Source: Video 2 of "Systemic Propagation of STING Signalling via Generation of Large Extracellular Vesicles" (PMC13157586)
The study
The authors use Drosophila larvae with genetically altered, GFP-marked cell clones in the eye-antennal discs to study extracellular vesicles and how tumours communicate with the immune system. They compare clones expressing oncogenic RasV12 alone with clones that also lack the polarity gene scribble, a well-known malignant tumour model.

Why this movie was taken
It is part of the basic whole-animal description and shows the RasV12-alone genotype; a companion movie shows RasV12, scrib-/-. A live whole-mounted larva, 6 days after egg laying, is filmed by confocal microscopy in its anterior region, anterior to the right. GFP (green) marks the clonal cells in the eye-antennal discs; unmarked tissue is dark. Single panel, a projection of a 33.3 µm stack. The printed clock runs from 0 to about 31 min over 32 frames, about 1 min apart; playback is 3 frames per second. Scale bar 250 µm.

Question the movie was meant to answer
Where is GFP signal seen in the anterior of a living larva with RasV12 clones, is any of it separate from the clones, and does it change over half an hour?

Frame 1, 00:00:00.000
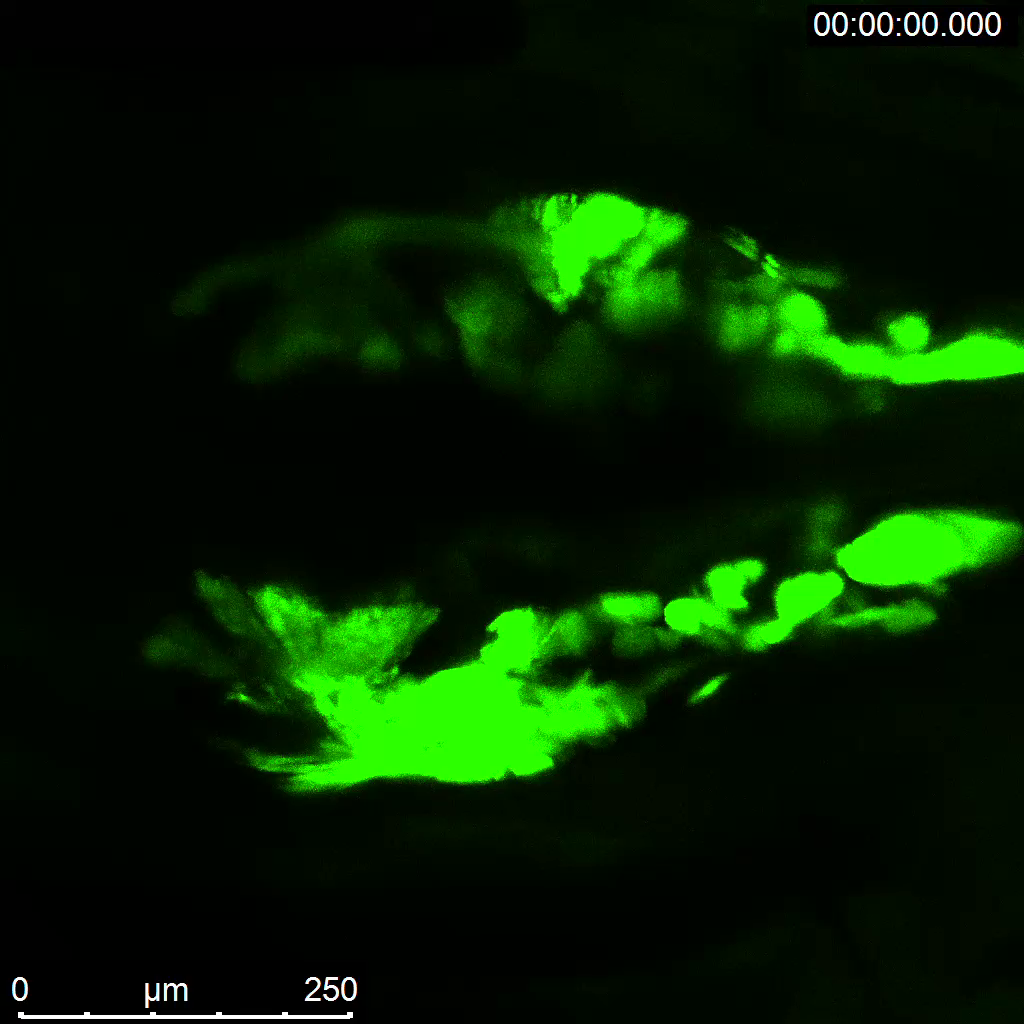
The two eye-antennal discs of this larva carry patches of RasV12 cells. These discs are paired epithelial sacs, connected to the brain posteriorly and to the mouthparts anteriorly, that normally grow through larval life and form the adult eye, antenna and head capsule. Active Ras drives growth, survival and differentiation. In other work, RasV12 clones with intact scribble form overgrown but non-invasive tumours, whereas losing scribble as well makes them invasive (PMC8396170). Hemolymph bathes the discs, so vesicles or debris shed by clones could reach hemocytes and distant tissues. The movie asks whether any GFP lies apart from the clones, and whether it moves.

At the start, GFP-positive clones form two bilateral chains running along the body, with a dark, unlabelled gap between them. Each chain has a large merged mass, probably in the eye-disc region. Behind the smaller mass, a much dimmer, blurred arch with several patches reaches back for more than 200 µm; it is probably labelled disc or optic-lobe tissue lying deeper. Further forward, clones are rounded islands roughly 30–100 µm across, separated by dark, presumably unmarked, tissue. A few slender flecks lie just lateral to both chains. At about 30 µm, the clearest is far too large to be a single vesicle; it could be a small clone, a labelled cell or tissue continuing out of the stack. Saturation hides detail within the clones, and one frame cannot show movement.

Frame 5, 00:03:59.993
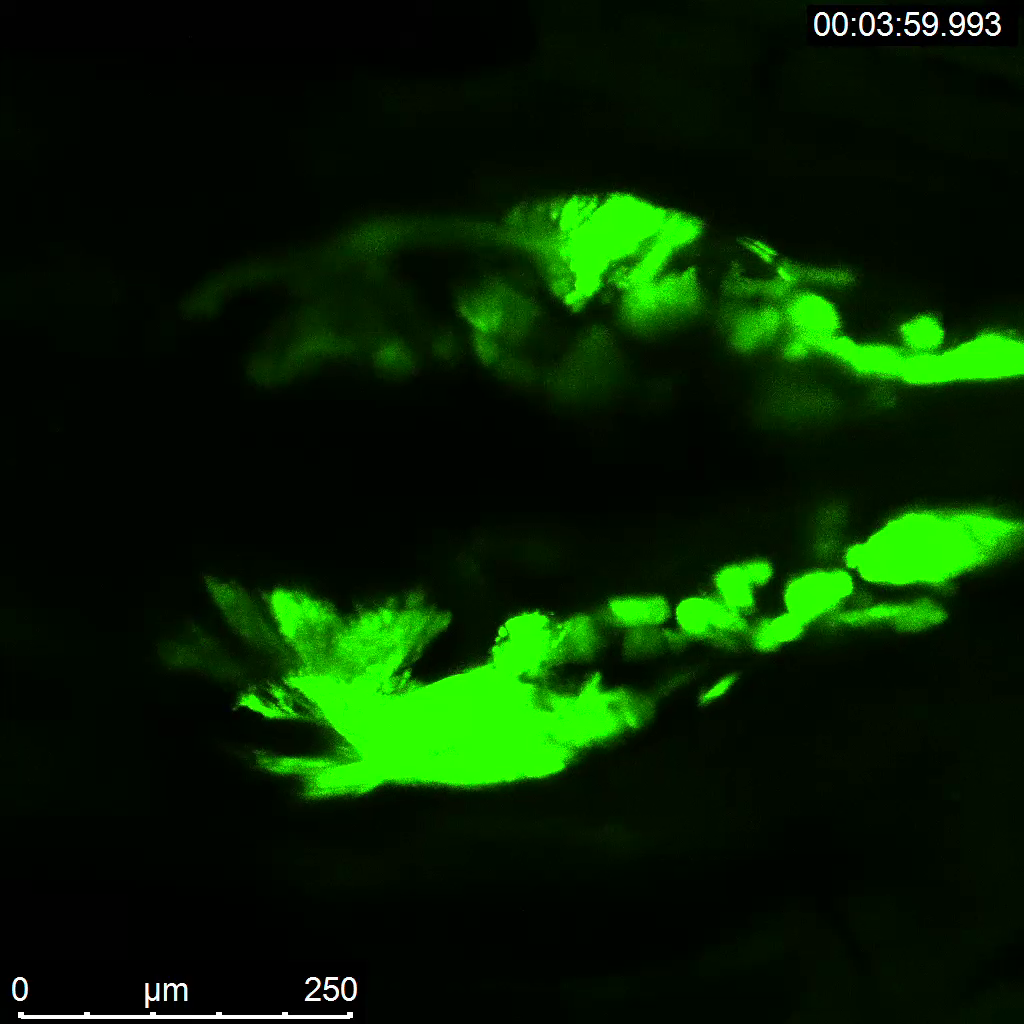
The RasV12 clones keep their arrangement over these four minutes, and the discs that carry them slide forward inside the larva. Both chains move by 7–12 µm, the posterior masses mostly in the last two minutes and the front clones more evenly, while neighbouring islands keep nearly the same spacing. A crease in the body wall beside them stays within about 2 µm, so the whole animal is not drifting along its axis. Migrating cells would move independently, so the discs are probably being pulled or pushed within the hemocoel, for instance by mouthpart or pharyngeal muscles. Clonal growth would be too slow to show here.

The clearest lateral fleck travels with its chain and keeps its place beside it, which argues against free drifting in hemolymph and fits a small clone or cell held to tissue.

At the medial edge of the large mass, a clone now shows a beaded border with a rounded bump about 7 µm across, visible from the first minute onward. It is cell-sized, perhaps a bulging or dying cell. Because the posterior flecks also sharpen, it may simply have come into focus. No GFP is seen leaving a clone.

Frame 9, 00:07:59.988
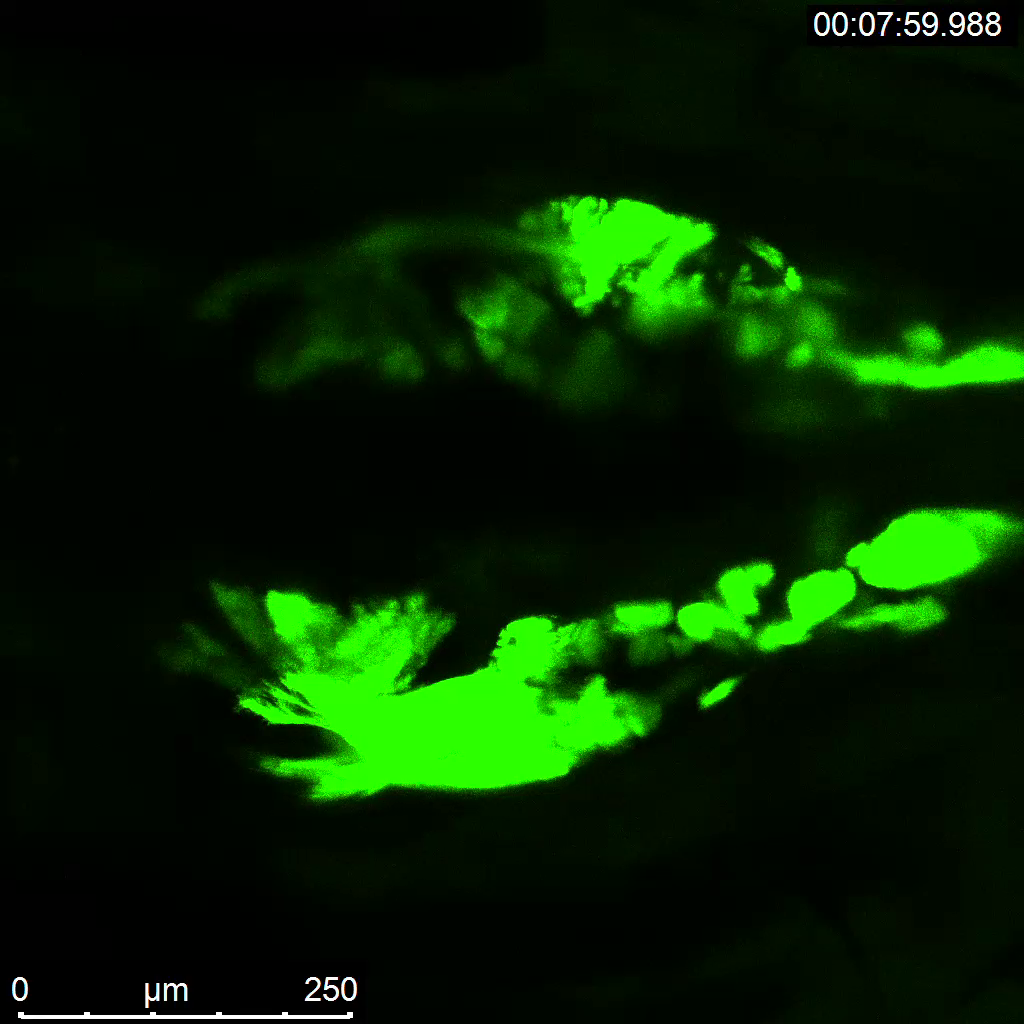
The larva's movements now rock the discs in depth as well as along the body, and the smaller posterior mass slides another 7 µm forward while the larger one moves about 2 µm. Along the smaller mass's chain, the rounded anterior clone dims within a minute, partly recovers, then dims again, and its neighbours fade with it. Dying or lysing cells would not regain GFP, so this clone is probably tilting out of the imaged stack, while the mass behind it shows sharper, more ragged edges.

In the opposite chain, neighbouring clonal islands appear to merge, separate, merge and separate again from one minute to the next. At 7 minutes, when they merge most, the isolated lateral fleck also lengthens, from about 28 to 33 µm, then shortens again. It has no neighbour to fuse with, so the islands probably only look joined because the discs moved while the stack was being collected. Such quick reversals point to brief muscle contractions.

The clearest lateral fleck keeps its place beside its chain. A fleck by the dimming clone gains a compact bright end, probably through refocusing. No GFP visibly detaches or travels away.

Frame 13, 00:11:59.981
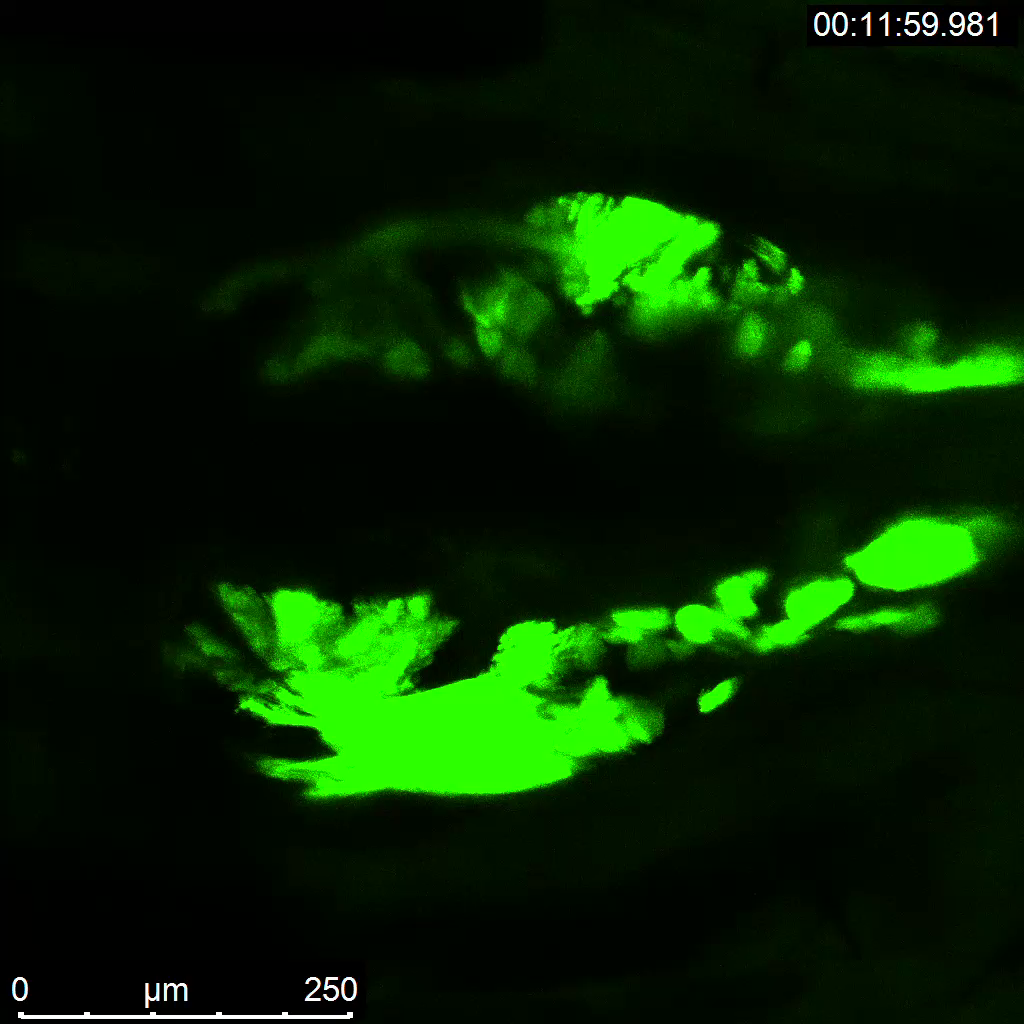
The larva's muscles keep jerking the discs while the RasV12 tissue itself holds its arrangement. Near 10 minutes the chain with the larger mass is pulled back: its mass and lateral fleck shift by 2–4 µm and return within a minute. The smaller mass hardly moves, although small clones ahead of it sit about 6 µm further back. Retraction of the mouthparts, to which the discs attach, could do this, but the mouthparts are not seen. The neighbouring islands look merged at 9–10 minutes and separate again at 11. The lone lateral fleck is also lengthened at 10 minutes, so movement during the scan probably causes most of this merging.

The rounded anterior clone regains its GFP at 9 minutes, then fades and stays faint through 12 minutes, while two small clones beside it sharpen. Loss of GFP-bearing cells or bleaching would not brighten and fade the same clone repeatedly, so tilting through the stack still fits best. The body wall brightens by about a fifth over these minutes, so the imaged depth is probably also shifting toward it.

The clearest lateral fleck again stays by its chain. Far behind, in the midline gap, a faint, roughly cell-sized speck comes gradually into view apart from both chains. It might be a hemocyte carrying GFP or autofluorescent tissue, but it is barely above background.

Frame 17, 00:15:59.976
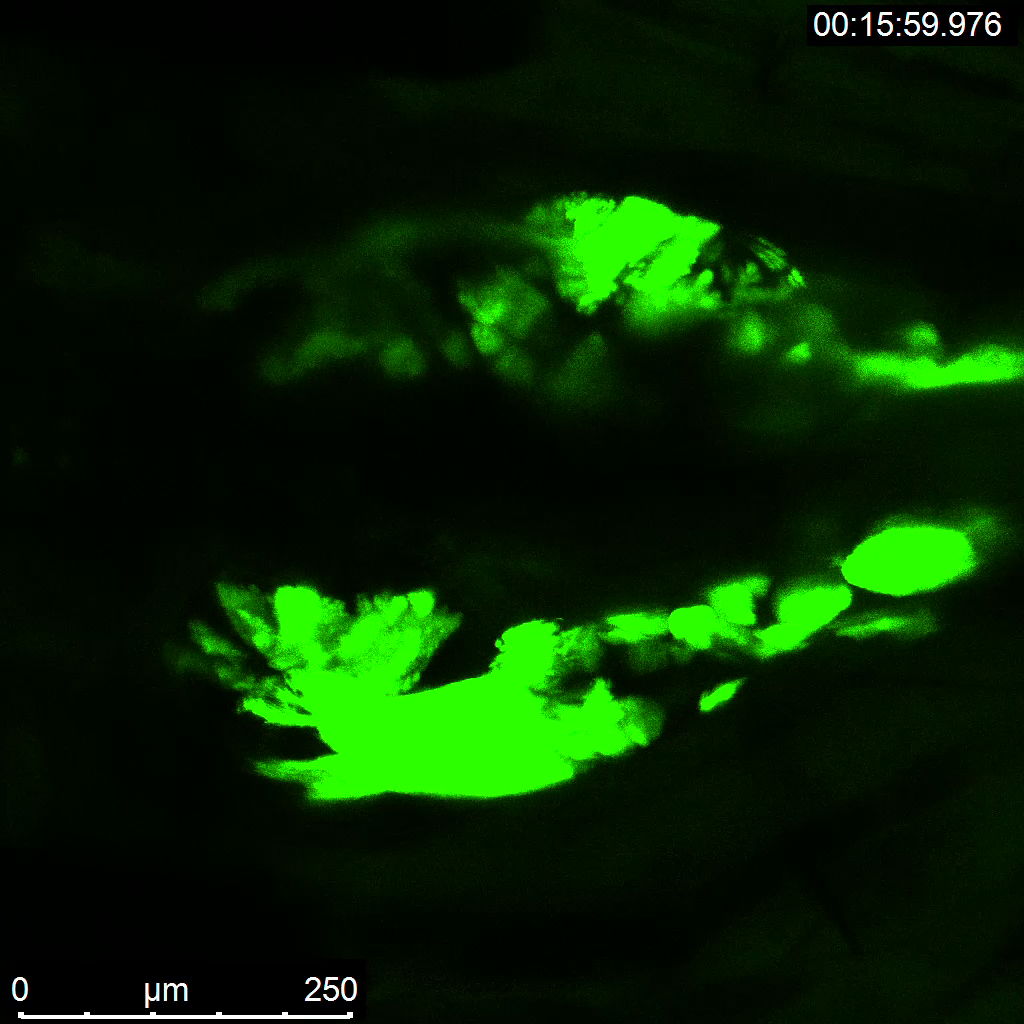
The RasV12 clones stay put and intact, apart from another brief jerk of the discs. At 15 minutes the chain with the larger mass is pulled back; its mass and lateral fleck move by 3–5 µm and return by 16 minutes. Its large anterior clone, which had been sliding back since 12 minutes, does not return, and ends about 5 µm further back and 3 µm lateral. The islands between them look swollen and joined at 16 minutes, probably because the discs were still moving during the scan and not because the tissue was squeezed.

In the opposite chain, the rounded anterior clone and its small neighbours brighten for that same minute after staying faint, so the one movement seems to bring them partly back into the stack. The patch just ahead of the main mass resolves into several thin, parallel streaks. These are probably tall, narrow epithelial cells or a folded labelled sheet tilting edge-on; nothing shows cells crawling out.

The body wall brightens by about 30% in these four minutes and its texture begins to show, as expected if the imaged depth is moving toward it. The lateral fleck stays beside its chain. The midline speck has held its place, which argues against a hemocyte or debris drifting in hemolymph. An attached hemocyte or autofluorescent tissue remains possible. No GFP visibly leaves a clone, although single vesicles would be too small to resolve here.

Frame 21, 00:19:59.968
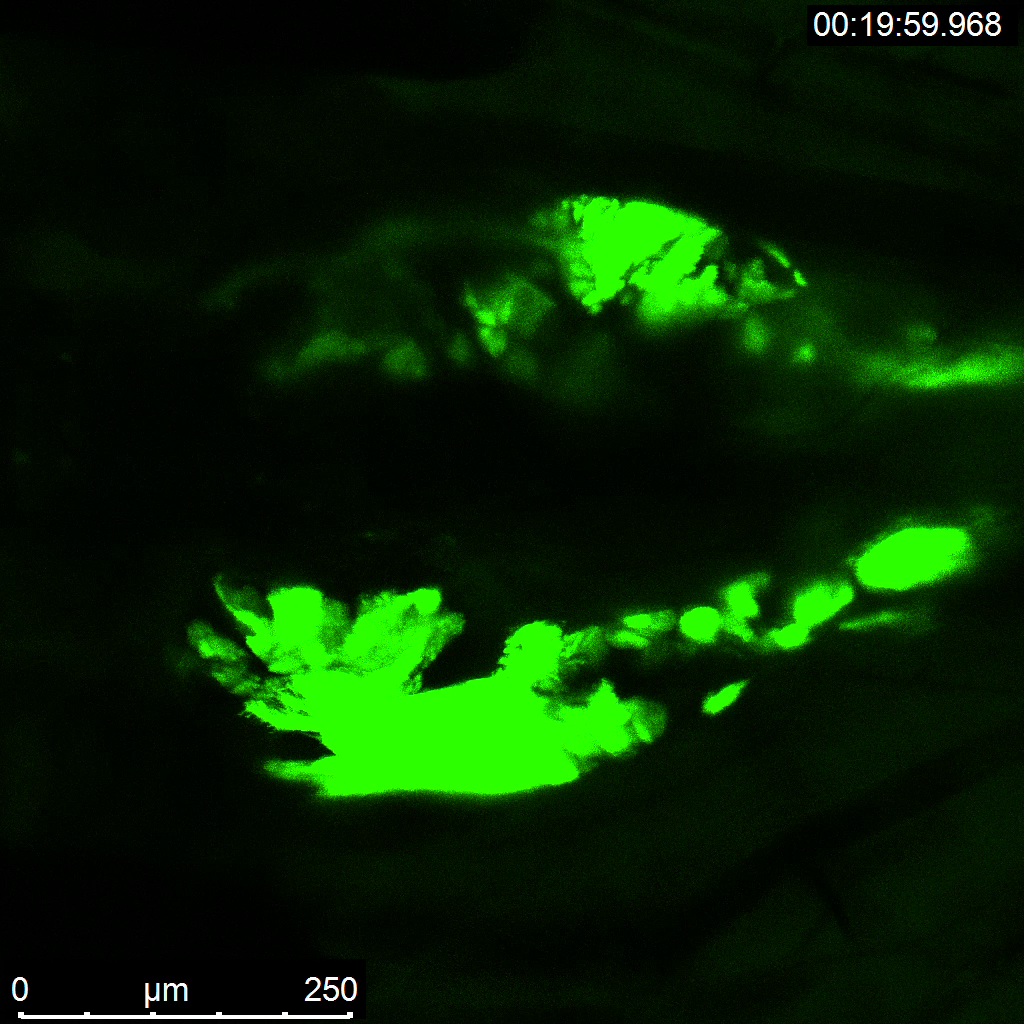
The front ends of both discs sink further out of the imaged depth while the posterior RasV12 masses stay in view. The elongated anterior clone of one chain fades and narrows over four minutes, along with the rounded clone beside it, which loses its brief recovery within the first minute. In the other chain, the islands that looked joined at 16 minutes are distinct again within a minute, as the front moves about 3 µm back toward the midline, and the thin clone lateral to the large anterior one dims. Meanwhile the posterior masses shift forward only a few micrometres and their cell edges sharpen, and the body wall brightens by another quarter. That combination fits a change in imaged depth and tilt better than GFP loss; some bleaching could be hidden by saturation. The parallel streaks thin to mainly one edge, again as expected of a tilting sheet.

The lateral fleck keeps its place beside its chain, and the distant midline speck keeps its own. By 19–20 minutes a few very faint flecks appear in the gap medial to the larger mass. Because nearby tissue sharpens too, they are probably stationary cells, debris or autofluorescent tissue coming into focus; nothing shows them leaving a clone.

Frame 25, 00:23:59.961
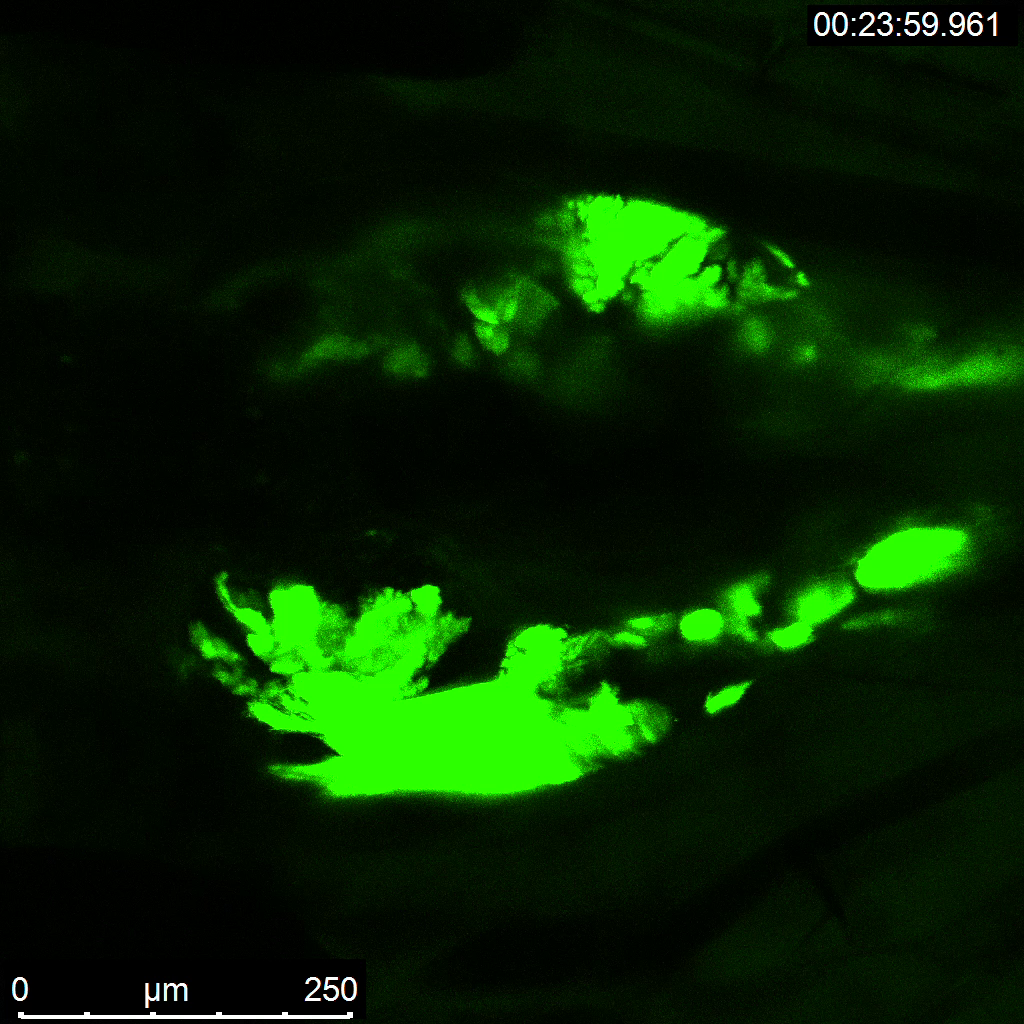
The front of both discs tips out of the imaged depth again, mostly in one step. The small anterior clones of one chain brighten at 21 minutes and hold until 23, then dim by 24 together with the elongated clone ahead of them; in that same minute these clones shift about 4–5 µm toward the midline. Several islands of the opposite chain dim and narrow at the same time. Over the four minutes the larger mass edges forward by only about 2 µm, while the strands at its posterior-medial border sharpen, one into a thin, curved process. This is probably the edge of a labelled sheet coming into focus; the movie does not show it extending like a crawling cell. Fading that is abrupt, shared and accompanied by displacement points to body movement more than gradual bleaching.

The faint flecks medial to the mass have kept their places for about four minutes, and the distant midline speck persists, so attached cells, debris or autofluorescent tissue fit better than material drifting in hemolymph. A point one or two micrometres across, barely above background, lies just ahead of the mass from 21 minutes onward. Its origin is unclear; it is not seen leaving the clone.

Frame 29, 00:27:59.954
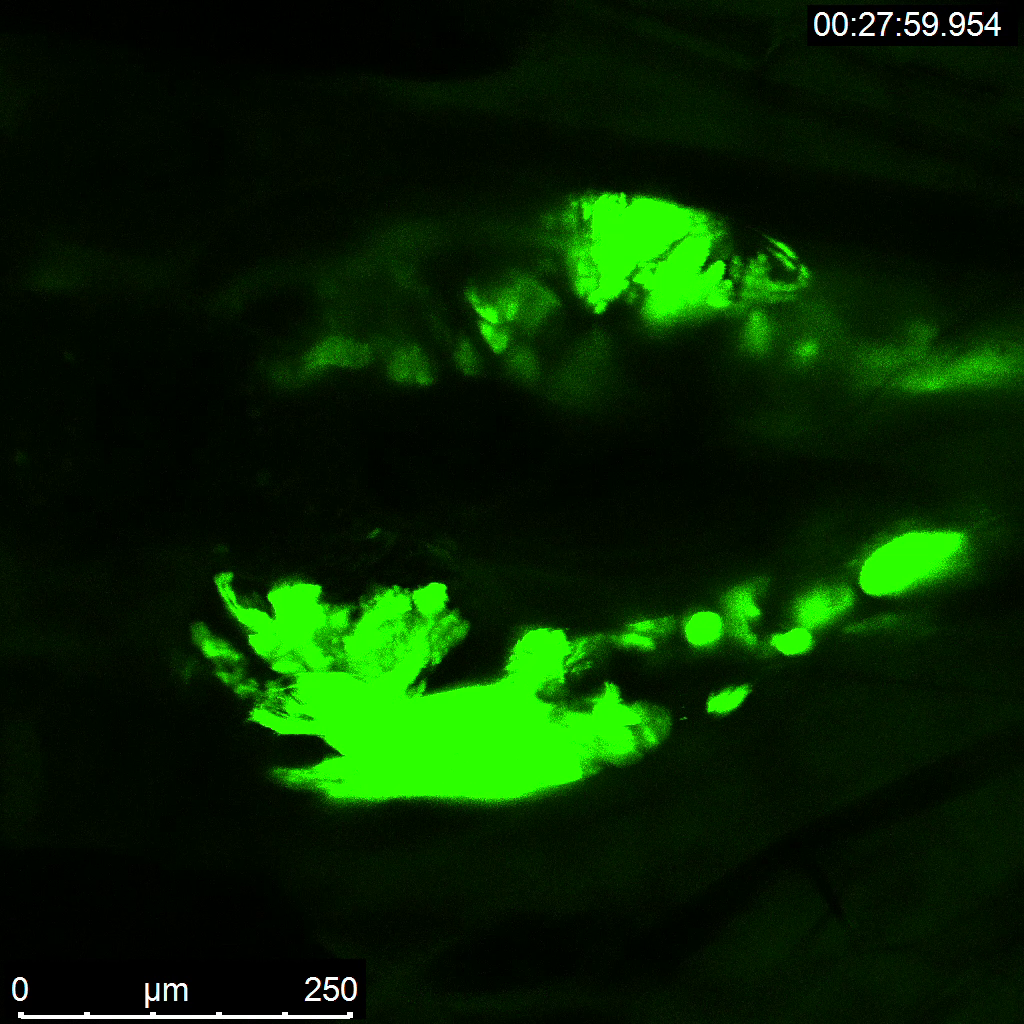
The RasV12 clones stay in place while the larva keeps making small, repeated movements. In one chain, the two small clones just ahead of the main mass brighten at 25 minutes, dim at 26, brighten at 27 and dim again by 28. At 26 minutes the dimming comes with a shift of about 4–5 µm toward the midline, which reverses as they brighten at 27. Their cells cannot lose and regain GFP that quickly, so these clones are probably rocking through the imaged depth. The nearby labelled sheet again shows parallel edges at 28 minutes, supporting reversible tilting rather than cell loss.

In the opposite chain, a wider dark gap opens between the elongated anterior clone and its dimming neighbour. The two clones move almost together, so the gap probably widens because the edges facing it are leaving the imaged depth, and not because the tissue is being pulled apart.

The lateral fleck, midline speck and faint flecks medial to the larger mass remain, with a few more barely visible beside the last group. The tiny point ahead of that mass is now a short streak, a few micrometres further forward. It could be refocused tissue or loose material; its identity and any release from the clone remain unresolved.

